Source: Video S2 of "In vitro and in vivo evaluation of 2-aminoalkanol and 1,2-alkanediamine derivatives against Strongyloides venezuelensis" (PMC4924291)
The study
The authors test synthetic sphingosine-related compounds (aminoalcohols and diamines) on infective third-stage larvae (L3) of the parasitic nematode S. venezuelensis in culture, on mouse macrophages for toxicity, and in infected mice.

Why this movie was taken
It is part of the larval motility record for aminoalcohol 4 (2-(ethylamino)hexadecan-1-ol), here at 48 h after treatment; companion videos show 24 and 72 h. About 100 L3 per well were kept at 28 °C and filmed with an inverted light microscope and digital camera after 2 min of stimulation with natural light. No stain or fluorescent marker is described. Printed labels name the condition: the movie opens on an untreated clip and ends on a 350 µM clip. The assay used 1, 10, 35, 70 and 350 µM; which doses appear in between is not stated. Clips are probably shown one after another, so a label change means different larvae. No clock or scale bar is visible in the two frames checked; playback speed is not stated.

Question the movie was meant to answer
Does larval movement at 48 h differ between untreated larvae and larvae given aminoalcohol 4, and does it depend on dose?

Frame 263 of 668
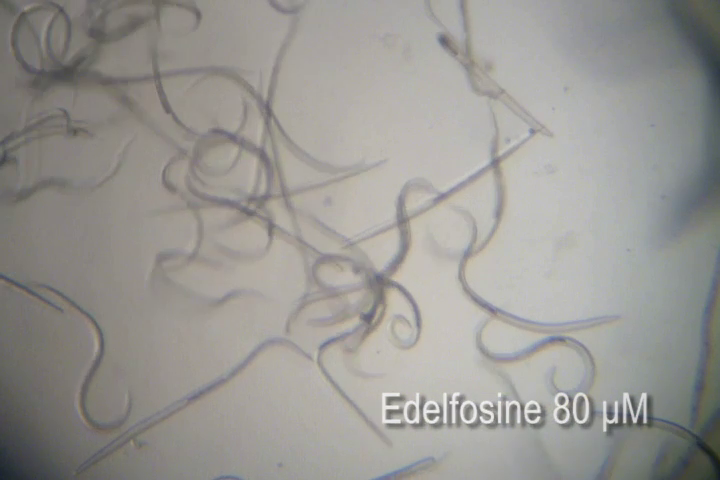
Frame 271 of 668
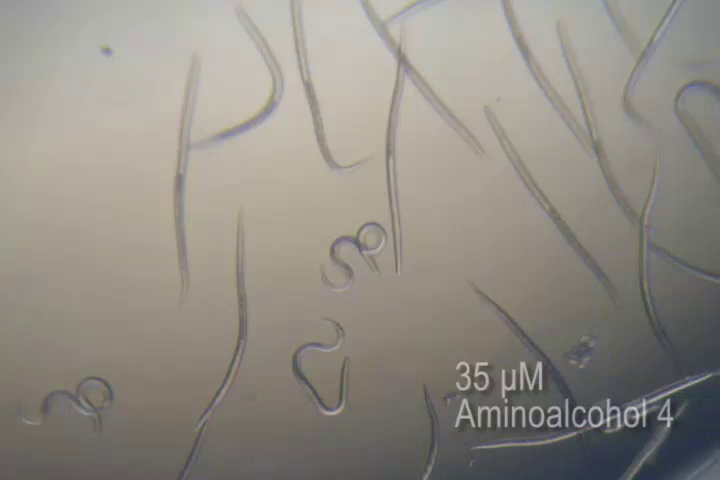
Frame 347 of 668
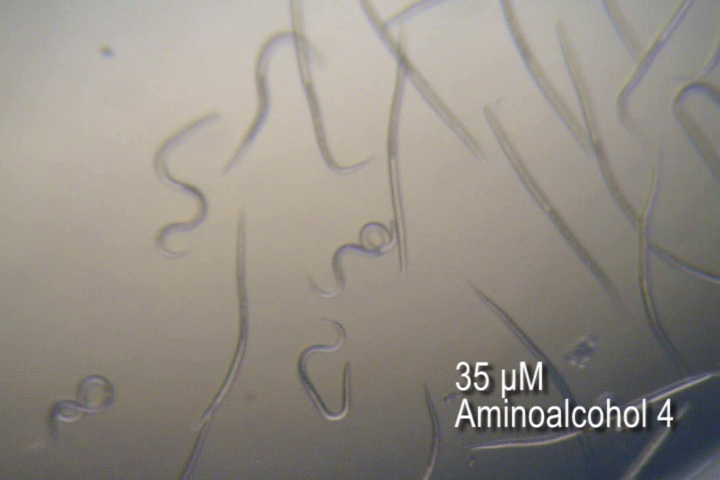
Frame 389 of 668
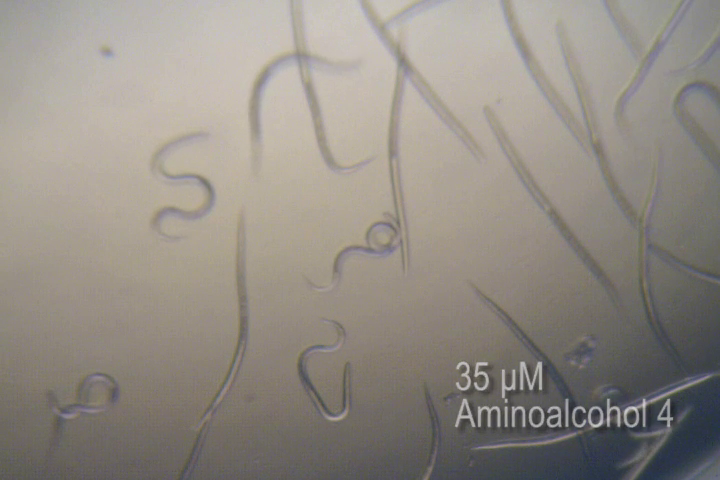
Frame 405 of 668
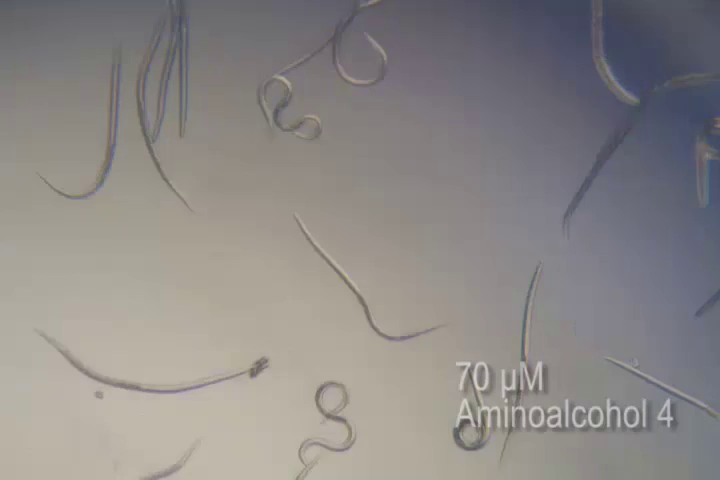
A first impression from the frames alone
Bends enter a larva but do not leave it, so a straight body compacts toward the coiled posture. Seen: one larva goes from straight (271, 280) to a hook at one end (297), then to an S (314), then to a serpentine with several bends (332 to 347). After that the bends deepen and the ends draw together (366 to 401), with no reversal and no bend running off the far end. Its final short-wavelength posture looks more like the compact larvae nearby than like the broad arcs of untreated larvae. Inference: the straight and coiled larvae may be two stages of one failure. Undulation starts, opposing muscle does not relax, and each new bend is added to those already held. That would point to impaired relaxation or inhibition, not simple loss of contraction. It would also explain why this field contains mostly straight or tightly bent bodies. Full coil formation was not seen.

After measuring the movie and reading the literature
A drugged worm bends slowly; not shown locked
One drug-treated worm larva slowly folds from straight to serpentine as bends creep along it, but 3 of the 5 treated larvae measured went the other way and opened up, so slow movement seen in a short clip is a safer reading than bends that cannot be released.

Untested first: no untreated wave speed was measured, the playback rate is unknown, and nothing here reads muscle or nerve. Cause stays open.

Seen: at 48 h in 35 µM aminoalcohol 4, one larva folds from straight to serpentine. End-to-end distance falls from 0.98 to 0.39 of body length and total turning rises from 0.5 to 9.4 radians, with one brief re-opening. There is no splice inside the clip.

The bends are not simply added and held; they travel. The first enters at the tapered, dark-gut end, which I infer is the tail, and moves from 0.81 to 0.56 of body length, slowing from 0.0044 to 0.0011 lengths per frame. The second nearly stops; the third keeps moving and does not slow. No bend leaves, but at its late speed the first would need about 500 more frames and the clip has 134. So non-exit is largely censored. Only the third bend clearly deepens late.

Failure to relax is not the general rule. Of five treated larvae measured, chosen because they could be traced, three opened and two compacted. The neighbour in the same frames reopened from 0.57 to 0.83 after first closing from 0.86. A larva at 70 µM, 48 h, straightened, turning 1.93 to 0.97 radians. A spiral larva at 35 µM, 24 h, uncoiled, though it kept a posterior bend. The other compacting larva, at 70 µM and 24 h, wound a tail ring and held it to the end. That ring came from an S-bend and hook at the tail, not from a multi-bend serpentine. By eye, three more treated larvae fold further and two more open; a ring at 72 h stays closed.

Two untreated larvae followed by eye also made and opened tight shapes, one repeatedly within about 100 frames. Coils are not drug-specific, although the focal larva's slow three-bend S was not matched in untreated larvae.

The paper gives an LC50 of 35.1 µM at 72 h and dose- and time-dependent viability loss; the passages read do not describe posture, and neither figure shows larvae. Slow and part-body movement are standard scores in a later Strongyloides study.

Slow undulation in a partly impaired larva, seen for less than one cycle, is the best reading (about 65%). Retained bends in individual larvae remain possible; a common straight-to-coiled route is not shown. Six of the twelve videos were not opened, and two opened movies reuse control clips.

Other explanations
1. Relaxation/inhibition failure with bends accumulating to a coil: about 18%. For: focal folding, bend 2 nearly stopped; 2 of 5 measured larvae compact; a 70 µM ring is held from about frame 455 to 517; retained posterior bend in the uncoiling larva. Against: 3 of 5 measured larvae open; the one ring whose formation was seen (1 of 1) winds up from an S-bend/hook at the tail while the rest straightens and bends anew, not from a multi-bend serpentine. No test of muscle or inhibition exists in these data.
2. Normal coiling or reversal as the whole account: about 14%. For: 2 untreated larvae followed by eye form and open tight shapes: 72 h, spiral (65), open (87-95), loop (117), nearly straight (133), spiral (153-163); 48 h, loop at 57-73 open by 79. Against: these look much faster, and no three-bend short-wavelength S was matched in them.
3. Drift, tilt or focus: about 3%. Against: ordered travelling curvature while straight neighbours stay fixed.

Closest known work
PMC11458022 (opened, passages only) is nearest: S. ratti L3 motility score with slow continuous, slow discontinuous, and sporadic posterior/anterior movement; aminoalcohols and diamines tested there for migration. Same graded slowing; no curvature or bend tracking in the passages read. PMC4924291 (opened): same movie; motility loss, no posture in the passages read. PMC5030097 (abstract only): C. elegans coils as normal reversible behaviour. PMC8553547 (abstract only): C. elegans hypercontraction mutants. Left as new: a curvature trace of one larva slowly folding; descriptive only.

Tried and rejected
Splice or frozen frames: rejected. Accumulation as the common fate: not supported, 3 of 5 measured treated larvae open. Coiled bodies as fixed end states: weakened but not excluded; in the 35 µM, 48 h clip two of the three compact larvae keep moving their free ends while their rings persist, and the third is nearly static. S3 ring shifts as a unit without opening. Diamine 17 and aminoalcohol 6 inspected only as sampled frames, no traces. Untreated wave speed: not measured.

